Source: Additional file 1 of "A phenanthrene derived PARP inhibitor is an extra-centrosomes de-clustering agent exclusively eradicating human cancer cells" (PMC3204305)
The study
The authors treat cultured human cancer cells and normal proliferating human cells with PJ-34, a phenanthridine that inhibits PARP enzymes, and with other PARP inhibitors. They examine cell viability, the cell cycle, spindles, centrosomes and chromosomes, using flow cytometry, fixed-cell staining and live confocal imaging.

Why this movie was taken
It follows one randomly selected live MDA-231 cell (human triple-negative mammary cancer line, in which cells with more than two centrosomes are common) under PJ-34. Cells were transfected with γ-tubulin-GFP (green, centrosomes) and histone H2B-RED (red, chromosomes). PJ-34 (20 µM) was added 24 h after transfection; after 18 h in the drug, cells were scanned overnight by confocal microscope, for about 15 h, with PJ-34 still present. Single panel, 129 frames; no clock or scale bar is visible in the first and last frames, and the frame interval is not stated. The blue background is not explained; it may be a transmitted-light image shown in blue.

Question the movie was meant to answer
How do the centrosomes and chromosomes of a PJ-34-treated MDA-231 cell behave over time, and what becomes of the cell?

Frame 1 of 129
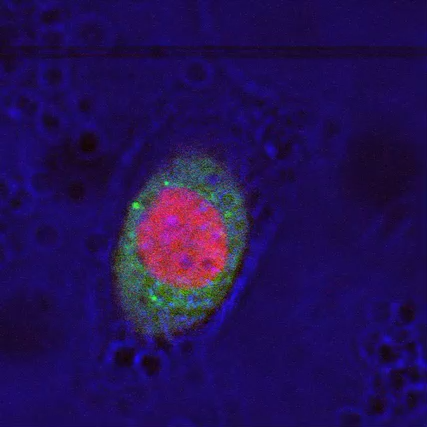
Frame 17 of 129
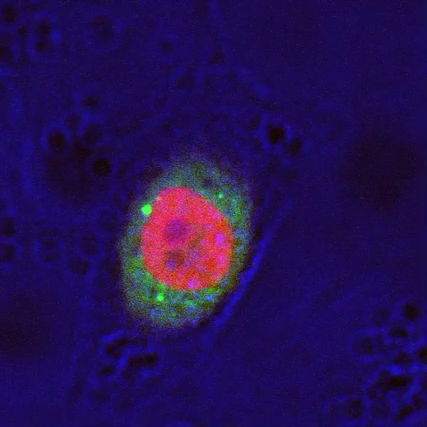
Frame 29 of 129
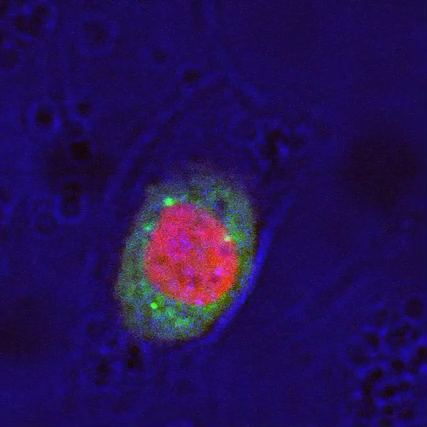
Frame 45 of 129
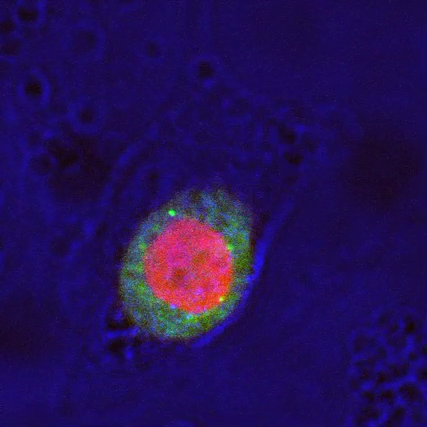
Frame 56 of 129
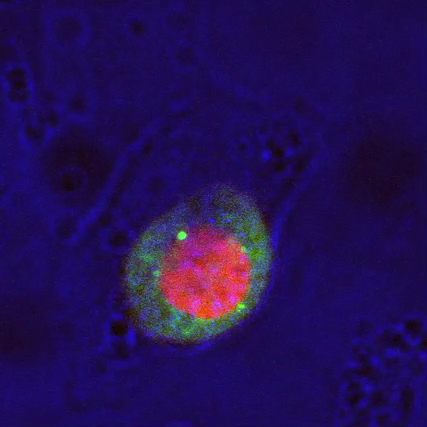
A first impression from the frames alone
Cell dies from interphase with γ-tubulin sites still scattered, without a spindle. Seen: H2B stays in one smooth nucleus through frame 118. No separate chromosomes or spindle poles appear, then blebbing (120) and nuclear collapse (125) follow. Known: the usual danger of unclustered extra centrosomes is a multipolar spindle, which needs mitosis. Inference: this death needs another route. Options are damage from a faulty division during the 18 h before imaging, an interphase effect of PJ-34, or stress from transfection and repeated laser scanning. With one cell and no untreated control, the cause is open.

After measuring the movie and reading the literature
Cell captioned as dividing dies without visibly dividing
In the one movie published as a drug-treated cancer cell dying in division, the nucleus stays whole and interphase-like in all 119 frames before the cell starts to bleb and collapse.

The decisive tests of cause cannot be run here: there is no caspase or cell-cycle marker, no record of the first 18 h in drug, and no untreated movie. What can be tested is whether this one cell was in mitosis when it began to die.

A mitotic cell compacts its chromosomes, loses nucleoli and lets cytoplasmic protein flood the nuclear space. In 119 of 119 frames before blebbing none of this is seen. H2B is one smooth ellipse (solidity at least 0.963) with nucleolus-like holes, and gamma-tubulin-GFP is excluded along at least 7 of 12 edge sectors in every frame. Five or six GFP foci ring the nucleus without forming two poles. The cell shrinks by about a quarter. At frame 120 it blebs; at 121-124 chromatin coarsens; at 125 the nucleus drops to about 60% of its area one frame earlier. Blebbing before condensation looks like apoptosis (established knowledge), unproven without a marker.

Against this reading: nuclear/cytoplasmic GFP drifts up from 0.52 to 0.74 before death, and the edge test fails from frame 120 as cytoplasm is lost, so the envelope cannot be judged afterwards. The nucleus also moves unusually far at 120 and 121 (10.8 and 8.0 px). Mitotic entry coinciding with death stays at about 7%. The foci are no longer evenly spread once blebbing begins. Brightness jumps are not splices.

The paper captions the movie as mitosis with scattered centrosomes ending in death and uses it in Fig. 2b. Its pixels before death do not support that label. The mottling in Fig. 2b fits transmitted-light granules over smooth H2B, an inference. Fixed multipolar mitoses in Figs 2a and 6 are separate evidence and stand.

The cause is open. G2 arrest or interphase damage fits PJ-34's known effects; an abnormal earlier division or scanning and transfection stress could also do it. One other PJ-34 cell with scattered foci survived imaging, which shows only that drug, foci and scanning together need not kill within the recording.

PMC4260758 already reports interphase death after PJ-34 in mouse neuroblastoma. What is left is narrow: one human cell, published as mitotic death, starts dying with an interphase nucleus. The first reader's observation is confirmed, except that 'scattered' holds only before blebbing; that no ongoing mitosis preceded death is supported; the alternative route is untested. A cohort tracked from drug addition, with mitotic history, caspase reporter and scanned and unscanned controls, would decide.

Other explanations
1) Delayed death after an abnormal mitosis or slippage in the unrecorded 18 h, about 25%. For: multipolar spindles reported from 6 h; scattered foci could be a leftover. Against: one smooth nucleus at frame 1, no micronuclei or lobing; not decisive.
2) Transfection or laser-scanning toxicity, about 20-25%. For: two vectors, overnight scanning, no untreated survival movie. Against, weakly: the Additional file 2 cell survived (1 cell); an apparently separate, unlabelled flat area beside the cell shows no blebbing to frames 128-129, but it lacks fluorophore and might be partly the same cell's lamella.
3) Mitotic entry at about frame 120 coinciding with death, about 7%. For: H2B coarsens at 121-124 and the GFP edge is lost from 120. Against: blebbing is already present at 120, a nuclear outline and nucleolus-like hole persist at 120-121, no arms appear, and the edge is lost because cytoplasm is lost.
4) Some foci are overexpressed GFP aggregates, not centrosomes: quite possible, no live centriole marker. Weakens 'scattered centrosomes', not the nuclear result.
5) Splice or missed mitosis: under 3%.

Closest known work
PMC4260758 (opened) is nearest: PJ-34, griseofulvin and RedBr-Nos disperse interphase centrosome clusters in N1E-115 mouse neuroblastoma and raise cleaved-caspase-3-positive interphase cells at 9 h, with a cell-clock assay. Same: PJ-34, scattered centrosomes, interphase death. Different: fixed populations, serum-starved mouse cells. Left as new: one human MDA-231 cell followed live to death, and that its published mitotic label does not fit the pixels.
PMC2815540 (opened): G2/M arrest from 6 h and massive death in MDA231; no site of death in the cycle.
PMC11706972 (opened): PJ-34 raises G2/M and sub-G1 in MDA-MB-231; no live fate.
PMC7352794 (opened): review attributing PJ34 death to mitotic catastrophe.
PMC5400547 (opened): searched words hit only its reference list.
PMC6817443: abstract only. Castiel et al. 2013, J Vis Exp, a live-imaging follow-up, was not found and not read; it may discuss similar movies.

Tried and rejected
Envelope breakdown at frame 120 as a finding: not shown; the edge test becomes undecidable there. Splice hiding a division: rejected. Gradual pre-mitotic condensation: rejected, H2B texture falls slightly to frame 118. Foci as a centrosome count: not used. Automated cell mask in Additional file 2 failed (took the whole frame), so survival there is judged by eye. Neighbour as a control: kept only as weak evidence, its identity is unclear. Searches gave nothing specific on PJ-34 interphase death in MDA-231.

